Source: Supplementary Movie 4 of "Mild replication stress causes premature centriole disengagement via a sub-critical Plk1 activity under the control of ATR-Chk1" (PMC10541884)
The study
The authors use untransformed human retinal pigment epithelial cells (hTERT-RPE1) to ask how mild DNA replication stress, induced with a low dose of the DNA polymerase inhibitor Aphidicolin, affects the coordination between the centrosome cycle and the cell cycle, and which DNA damage response and cell cycle kinases are involved.

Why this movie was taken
It belongs to a live-imaging set that follows spindle shape in cells given Aphidicolin, inhibitors of the kinase Wee1, or both. Here the cells received only the second Wee1 inhibitor (Wee1i-2, MK1775, 0.5 µM), without Aphidicolin. The cells stably express EB3-GFP (marker of the mitotic spindle; green) and H2B-mCherry (marker of DNA; red). It is a single two-colour panel, filmed with a 60x objective at 37 °C, one image every 3 min; z-slices were 2 µm apart. The printed clock reads hours:minutes, from 00:00 to 01:54 (39 frames). Scale bar 5 µm.

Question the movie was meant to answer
What do the spindle and the DNA look like over time in a cell treated with this Wee1 inhibitor alone?

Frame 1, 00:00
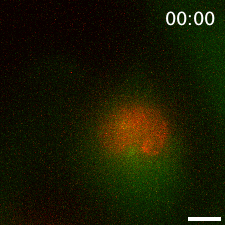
This RPE1 cell has not yet built a spindle and is probably in late G2 or early prophase. H2B-mCherry fills one nucleus about 10 µm across, without resolved chromosomes. The nucleus is indented on one side, beside a lobe of denser histone signal, which could be early condensation or simply an irregular nuclear shape. EB3-GFP, which binds growing microtubule plus ends, is mostly a diffuse cytoplasmic pool on that same side. Within it are two faint concentrations about 4 µm apart, one at the indentation and one over the nucleus. They are probably the two centrosomes, already separating along the nuclear envelope, although blur could hide a fainter extra focus.

Normally the centrosome duplicates once, in S phase, and each of the two resulting centrosomes, carrying a pair of centrioles, organises one spindle pole. Wee1 holds CDK1 inactive by phosphorylating tyrosine 15 until replication is finished; it also restrains CDK2. MK1775 lifts that brake, so cells can enter mitosis early, sometimes with under-replicated or damaged DNA. Excess CDK activity might also disturb the centrosome cycle, for example by separating centriole pairs too soon and creating extra poles. With no Aphidicolin present, the cell tests what Wee1 loss does by itself: whether the spindle forms with two poles, and whether the chromosomes align and segregate.

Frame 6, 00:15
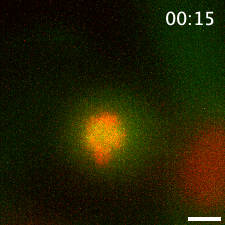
The cell has entered mitosis and reached prometaphase. H2B-mCherry is patchier by 00:03 and has an angular, jagged outline at 00:06, so the nuclear envelope probably broke down around then, although no envelope marker shows it. By 00:15 the chromosomes are packed into a brighter mass about 6 by 8 µm, with one group still protruding and no metaphase plate.

The two EB3-GFP foci, about 5 µm apart at 00:03, brighten to similar strength, which supports the reading that they are the two centrosomes starting to nucleate spindle microtubules. From 00:06 to 00:12 EB3 spreads among the chromosomes, which lie around it in a wedge. Microtubules from the centrosomes are probably capturing kinetochores and drawing the chromosomes inward. The cytoplasmic EB3, lopsided at first, now surrounds the chromosomes more evenly, consistent with cell rounding.

At 00:15 EB3 and DNA overlap almost completely, perhaps because the spindle is tilted or seen end-on, so the poles cannot be counted. Entry under Wee1 inhibition looks prompt, but whether it was premature cannot be judged here.

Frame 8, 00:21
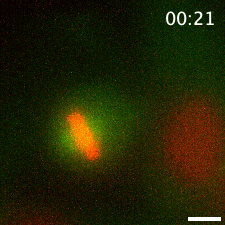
The chromosomes have congressed into a metaphase plate, and the spindle now looks bipolar. By 00:18 the H2B-mCherry mass has narrowed into a thick bar with ragged ends, and EB3-GFP is concentrated on both sides of it. By 00:21 the bar is smoother, about 8 µm long and 3 to 3.5 µm wide, and the group that protruded at 00:15 has merged into its end. Opposing pulls on sister kinetochores, together with polar forces pushing on chromosome arms, probably hold the chromosomes at this midline.

The two EB3 zones are best read as half-spindles facing each other across the plate, with growing microtubule ends in each. The EB3-DNA overlap at 00:15 may therefore have been a tilted spindle that has since turned side-on, though congression itself would also separate the signals.

Alignment took roughly 12 to 15 minutes from the probable envelope breakdown, which is unremarkable for RPE1 cells. Wee1 inhibition has not visibly prevented bipolarity or alignment here, but the blurred poles could still hide a small extra one.

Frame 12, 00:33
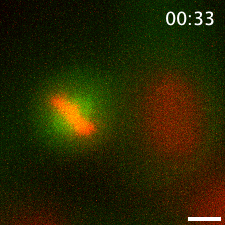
The cell stays in metaphase with its sister chromatids still together, while the spindle turns within the cell. The H2B-mCherry plate remains one bar flanked by two EB3-GFP half-spindles, but its long axis rotates by a little under 20°, nearly all of it between 00:24 and 00:27. Cortical dynein pulling on astral microtubules probably drives this turn, although neither is resolved here. The neighbouring nucleus also shifts, so much of the plate's displacement may be field drift; that nucleus shows no matching rotation.

The plate broadens and gains a shoulder at 00:27, is slimmer by 00:30, and has one thicker end at 00:33. The chromosomes may be oscillating or slightly misaligned at the edge, but tilting of the plate could look the same.

About 27 minutes after probable envelope breakdown, there is still no anaphase. This is around or slightly beyond the usual time in untreated RPE1 cells. An unsatisfied spindle checkpoint or excess CDK1 activity might contribute, but one cell cannot show a delay due to the inhibitor. No third pole is evident.

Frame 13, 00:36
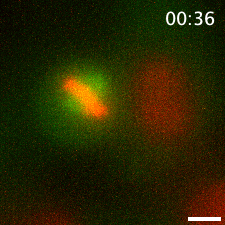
The cell remains in metaphase, about 30 minutes after probable envelope breakdown, with sister chromatids still held together. The H2B-mCherry plate is a single, unsplit bar of similar length and width, its thicker end still present, so there is no sign that separase has been activated. Its orientation is now steady, which suggests the spindle has settled after its earlier turn.

The spindle shifts by about 3 µm. The neighbouring nucleus moves along one axis with it, pointing to drift, but the two also draw closer together, so some real movement is likely. More diffuse EB3-GFP now lies on the side of the plate away from that neighbour, so the spindle may sit off-centre in its cell. Uneven cortical pulling could do this, though a change in cell shape or focus could look similar.

EB3 still flanks the plate on both sides, and the half-spindle facing the neighbour looks more compact, which still fits bipolarity without an obvious extra pole.

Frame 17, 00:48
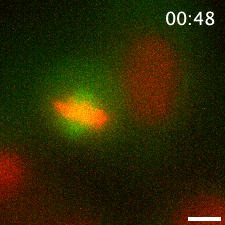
The spindle is swinging within the cell while the chromosomes remain unseparated, about 42 minutes after probable envelope breakdown. From 00:39 to 00:45 the H2B-mCherry plate broadens and its overlap with EB3-GFP grows, then by 00:48 it is slimmer again, with tapered ends. This reversal fits a spindle tilting and returning better than the start of anaphase, although temporary loosening of the plate is possible.

Between 00:45 and 00:48 the plate turns by roughly 20 to 25° and moves about 3 µm, while the neighbouring nucleus barely shifts, so most of this movement is real. Diffuse EB3 now lies mainly on the opposite side of the plate, as if the spindle had crossed the cell. Alternating cortical dynein pulls on astral microtubules could drive this, so my earlier reading that the spindle had settled was wrong.

EB3 again marks two opposing half-spindles, with no clear third pole. Metaphase now looks prolonged for RPE1; an active checkpoint, altered CDK1 activity or imaging stress could contribute.

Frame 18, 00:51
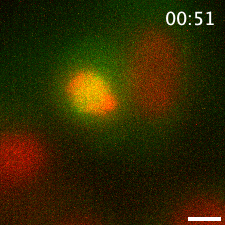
The spindle appears to have tipped towards the viewing axis, so the metaphase plate is now seen more face-on. Within 3 minutes the H2B-mCherry bar broadens from about 3 to 5 µm while staying roughly 8 µm long, and EB3-GFP, which flanked the plate at 00:48, now overlaps almost all of it. A similar but weaker broadening reversed earlier, so continued spindle rocking, probably driven by uneven cortical pulling, is the simplest reading.

Anaphase onset along a tilted axis or loosening of the plate could look alike, but no two separate chromatid masses are visible. One end of the mass remains rich in histone and poor in EB3, so some chromosomes probably lie at the spindle's edge.

The mass moves about 3 µm. The two neighbouring nuclei shift the same general way by unequal amounts, so drift or neighbour movement may contribute. The poles cannot be counted in this view, about 45 minutes after probable envelope breakdown.

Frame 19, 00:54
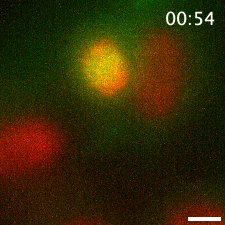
The spindle has probably tipped further towards the viewing axis, so the chromosomes are now seen almost face-on. The H2B-mCherry mass rounds up from about 8 by 5 to roughly 8.5 by 6 µm. EB3-GFP is strongest over its middle, while histone signal dominates the rim, mainly at one end. A spindle viewed down its pole-to-pole axis would look like this, with microtubules in the centre and chromosomes around them. The histone-rich knob seen at 00:51 no longer stands out and has probably merged into that rim as the view changed.

The mass also moves about 4 to 5 µm, more than either neighbouring nucleus, so the spindle or its cell is really moving, with some drift added. Continued cortical pulling on astral microtubules is a plausible driver.

Loosening of the plate, or anaphase along the viewing axis, remains possible because separating chromatids would be stacked in this view. No two masses are visible about 48 minutes after probable envelope breakdown, and the poles still cannot be counted.

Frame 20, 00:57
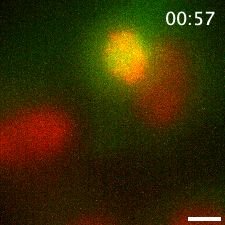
The chromosomes remain together in one mass about 51 minutes after probable envelope breakdown, and the spindle still appears tipped towards the viewing axis. The H2B-mCherry mass keeps nearly the same oval shape, about 8 by 6 µm, and the same histone-rich end, with EB3-GFP overlapping most of the rest. The broad view has now lasted three frames, so this is a more sustained reorientation than the brief broadening before 00:48. That persistence also keeps loosening of the plate, or anaphase hidden along the viewing axis, in contention.

The mass moves almost 4 µm, closing in on one neighbouring nucleus. The surrounding nuclei shift by different amounts and in different directions, so uniform drift cannot explain everything; the mitotic cell or its spindle, and probably its neighbours, are moving too. EB3 is slightly clearer along two opposite flanks of the mass, perhaps the start of a tilt back, but this is too diffuse to identify poles.

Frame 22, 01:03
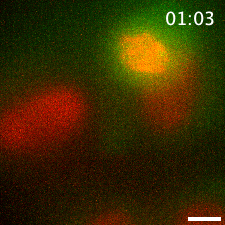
The spindle is losing its dense EB3-GFP signal while the chromosomes still appear as one mass, so the cell is probably starting anaphase with the spindle seen close to end-on, about 57 minutes after probable envelope breakdown. EB3 over the mass was about twice as bright as the surrounding cytoplasm up to 00:54. That ratio falls to about 1.7 at 01:00 and 1.3 at 01:03, as EB3 brightens through the rest of the rounded cell. Bleaching would not raise the cytoplasm. In the untreated control of the same study the ratio drops similarly as anaphase begins, because the spindle is remodelled and EB3 disperses. A change of focal plane could contribute.

The H2B-mCherry mass changes from an 8 by 6 µm oval to a nearly round disc about 7 µm across at 01:00, then to an angular oval of about 7.5 by 6 µm, with its long axis turned roughly 30°. The histone-rich end has gone. Two sister sets stacked along the viewing axis would look like one mass, but so would an intact plate seen face-on, so separation itself is not yet shown.

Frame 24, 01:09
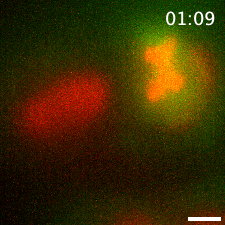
The chromosomes are separating and the cell is elongating with them, so anaphase is under way about 60 to 63 minutes after probable envelope breakdown. H2B-mCherry forms a four-armed cross at 01:06. By 01:09 it has stretched into a mass 9 to 10 µm long, with a narrow middle and two forked ends. The cell outlined by diffuse EB3-GFP was nearly round, about 12 to 13 µm across, at 01:06; it is now about 16 by 11 µm, lengthened roughly along the line joining the two ends. Pulling on sister chromatids plus sliding apart of the spindle halves would produce both changes. The early cross is probably two sister sets overlapping at an angle as the tilted spindle comes into view.

The still-joined middle could be overlap, or trailing chromosome arms and bridges. In other cells, branched plates can also form between three or more poles. Here EB3 is spread through the cell, apart from a brief bright point beside the mass at 01:06, so poles cannot be counted; a four-armed outline alone is weak evidence for extra ones. Cohesion loss could separate chromatids too, but would not by itself explain the elongating cell and dispersed EB3.

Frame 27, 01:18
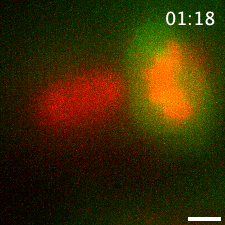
The cell completes a visible separation into two chromosome sets and begins to change shape for division. By 01:12 H2B-mCherry forms two roughly parallel bars, each about 6 µm long, with centres nearly 5 µm apart. The EB3-GFP outline has lengthened to about 19 µm, and at 01:12 and 01:15 it is slightly indented between two rounded lobes, each holding one bar. This fits late anaphase with early, shallow furrowing. EB3 no longer concentrates over a spindle; its level over the chromosomes is nearly that of the cytoplasm.

The bars pivot into a V at 01:15, and by 01:18 overlap in one bent band about 10 to 11 µm long, roughly 72 minutes after probable envelope breakdown. Daughter chromosome sets also swing after anaphase in the untreated control, but there they lie more than 10 µm apart. Here the visible gap stays short. The division axis may be tilted, so that part of the separation lies along the view, or bridges or weak spindle elongation may have limited it.

Only two sets are seen, which favours a two-way division, although the poles are not resolved. The chromosomes remain condensed, the indentation has not deepened by 01:18, and completed cleavage is not shown.

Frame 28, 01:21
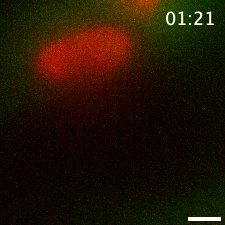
The dividing cell has mostly left the field, so this interval cannot show whether its cleavage was completed or its two chromosome sets moved fully apart. Only a patch of H2B-mCherry with overlapping EB3-GFP remains at the field edge, with diffuse EB3 beside it. It is probably part of the same cell, but it is too cut off and blurred to give the arrangement of the chromosomes.

The neighbouring interphase nucleus keeps its shape and orientation but shifts about 7 µm the same way, so stage or field drift probably explains much of the loss. If the patch is the segregating chromosomes, they moved at least 12 µm, more than the neighbour. The rounded cell may therefore also have shifted, as loosely attached mitotic cells can, or neighbouring cells may have moved it.

The earlier signs of anaphase are neither strengthened nor weakened here, and the cell's disappearance is not evidence of completed division or of death.

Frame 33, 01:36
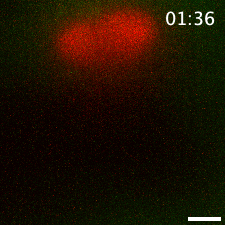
The dividing cell is now out of view, so the end of its division cannot be read. By 01:24 the H2B-mCherry patch at the field edge has gone, and the EB3-GFP beside it fades over the next few frames. The cell was lost after its chromosomes had separated into two sets and it had elongated, but before a completed cleavage or reformed nuclei could be seen.

The nucleus still in view belongs to the interphase neighbour. It stays about 14 µm long, with smooth edges, no condensed chromosomes and only weak EB3 around it, so it shows no sign of entering mitosis. From 01:24, and more clearly from 01:30, its histone signal is stronger at both ends than in the middle, giving it a two-lobed look. This is not division: the halves stay joined and do not move steadily apart. A folded nucleus, two overlapping nuclei, or a slightly different plane through an uneven one could explain it; the blur prevents choosing. It ends about 4 µm from its 01:21 position, which drift or slow cell movement could produce.

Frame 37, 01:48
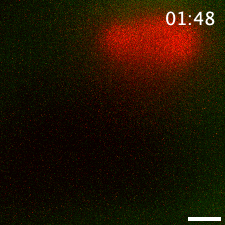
The interphase neighbour is still the only nucleus in view, and it moves and turns without any sign of entering mitosis. It shifts about 6 to 7 µm over 12 minutes, fairly steadily, while its long axis rotates by roughly 15 to 20°. The shift could be cell migration, since about 0.5 µm/min is plausible for RPE1 cells, or field drift, because no second nucleus remains for comparison. Simple drift would not cause the rotation, so the cell or its nucleus is probably turning, perhaps through microtubule motors or actin flow acting on the nuclear envelope.

H2B-mCherry stays diffuse over about 15 µm, and the notch between the two lobes becomes shallower as the middle fills in. This further argues against division and favours one folded or uneven nucleus, though two overlapping nuclei remain possible. EB3-GFP is hazy nearby, apart from one faint concentration that stays close to the nucleus and may be its centrosome; there is no spindle.

The dividing cell has not clearly returned, so whether it completed cleavage remains unknown.

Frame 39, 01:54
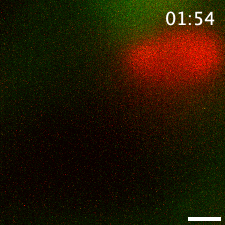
The interphase neighbour keeps moving while a zone of EB3-rich cytoplasm comes into view beside it. The nucleus shifts about 4 to 5 µm in six minutes, a little faster than before, and its long axis turns by roughly 10°. Its H2B-mCherry stays diffuse and joined across both lobes, so it is still in interphase.

The EB3-GFP haze strengthens at the field edge by 01:51 and extends further in by 01:54 as the nucleus moves away from that edge. Drift or migration is therefore probably carrying this cytoplasm into view, rather than EB3 suddenly accumulating. It is about twice as bright as the interphase cytoplasm seen earlier beside this nucleus, which would suit a thicker, still rounded cell, such as a daughter of the dividing cell. It could equally be another bright cell; with no chromosomes, resolved pole or aster in it, the frames cannot decide.

The movie thus shows early alignment on an apparently bipolar spindle, then a long metaphase, then separation into two chromosome sets as the cell elongates under Wee1 inhibition. It shows no clear extra pole, it does not show completed division, and one cell cannot attribute the delay to the drug.

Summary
Wee1 restrains CDK1 until replication is finished; MK1775 removes that brake. Once mitosis begins, centrosome-organised microtubules must align the chromosomes and hold the sister chromatids under tension until the checkpoint permits anaphase. This RPE1 cell began with an intact-looking nucleus and two faint EB3-GFP foci, probably its two centrosomes (00:00), lost its envelope near 00:06 and formed a plate by 00:21. EB3 then marked two apparent half-spindles, one on each side of the H2B-mCherry bar (00:36). The spindle turned repeatedly until 00:48, and from 00:51 the chromosomes appeared as a broad disc, probably a plate seen nearly face-on. Anaphase began at about 01:00 to 01:06: EB3 left the spindle for the cytoplasm, the mass became a cross and then two bars (01:12), and the cell lengthened from about 12 to 19 µm with a shallow waist. The two sets then tilted and overlapped as a bent, still condensed band (01:18). The cell mostly left view by 01:21, before completed cleavage could be seen; only an interphase neighbour remained clear until 01:54.

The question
With Wee1i-2 alone, this cell built an apparently bipolar spindle: two EB3 foci at 00:00 and 00:03, then two half-spindles around one plate (00:18 to 00:48). The DNA aligned within about 15 minutes, stayed in one mass until about an hour after envelope breakdown, and then separated into two sets as spindle EB3 dispersed and the cell elongated (01:03 to 01:15). No clear extra pole appears; four separate EB3 foci can be seen in the Aphidicolin cell filmed for the same study. However, the poles are blurred after prophase, the broad view from 00:51 to 01:03 hides them, and the end of division is lost. One cell cannot show how often Wee1 inhibition gives this result.

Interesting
1. Anaphase began about 55 to 60 minutes after probable envelope breakdown, against about 21 to 24 minutes in the untreated control cell of this study. In HeLa cells, MK1775 delays the metaphase-to-anaphase step, with cyclin B1 kept high (PMC5650293). An active checkpoint or light stress could also contribute. Prolongation: fairly sure; cause: unsure. Follow cyclin B1 and Mad1 in many cells, and add an Mps1 inhibitor.

2. The two chromosome sets stayed only about 5 µm apart in view and then overlapped, while sets in the control moved more than 10 µm apart. A tilted division axis, chromatin bridges or weak spindle elongation could explain this. Anaphase: fairly sure; cause of the short gap: unsure. Full z-stacks and a marker of ultrafine bridges would separate these.

3. The spindle turned and probably tipped repeatedly before anaphase. Uneven cortical dynein pulling or weak adhesion could cause this. Turning: fairly sure, despite drift; tipping: moderately sure. Full z-stacks with pole, NuMA and cortex markers, plus mild dynein inhibition, would test it.

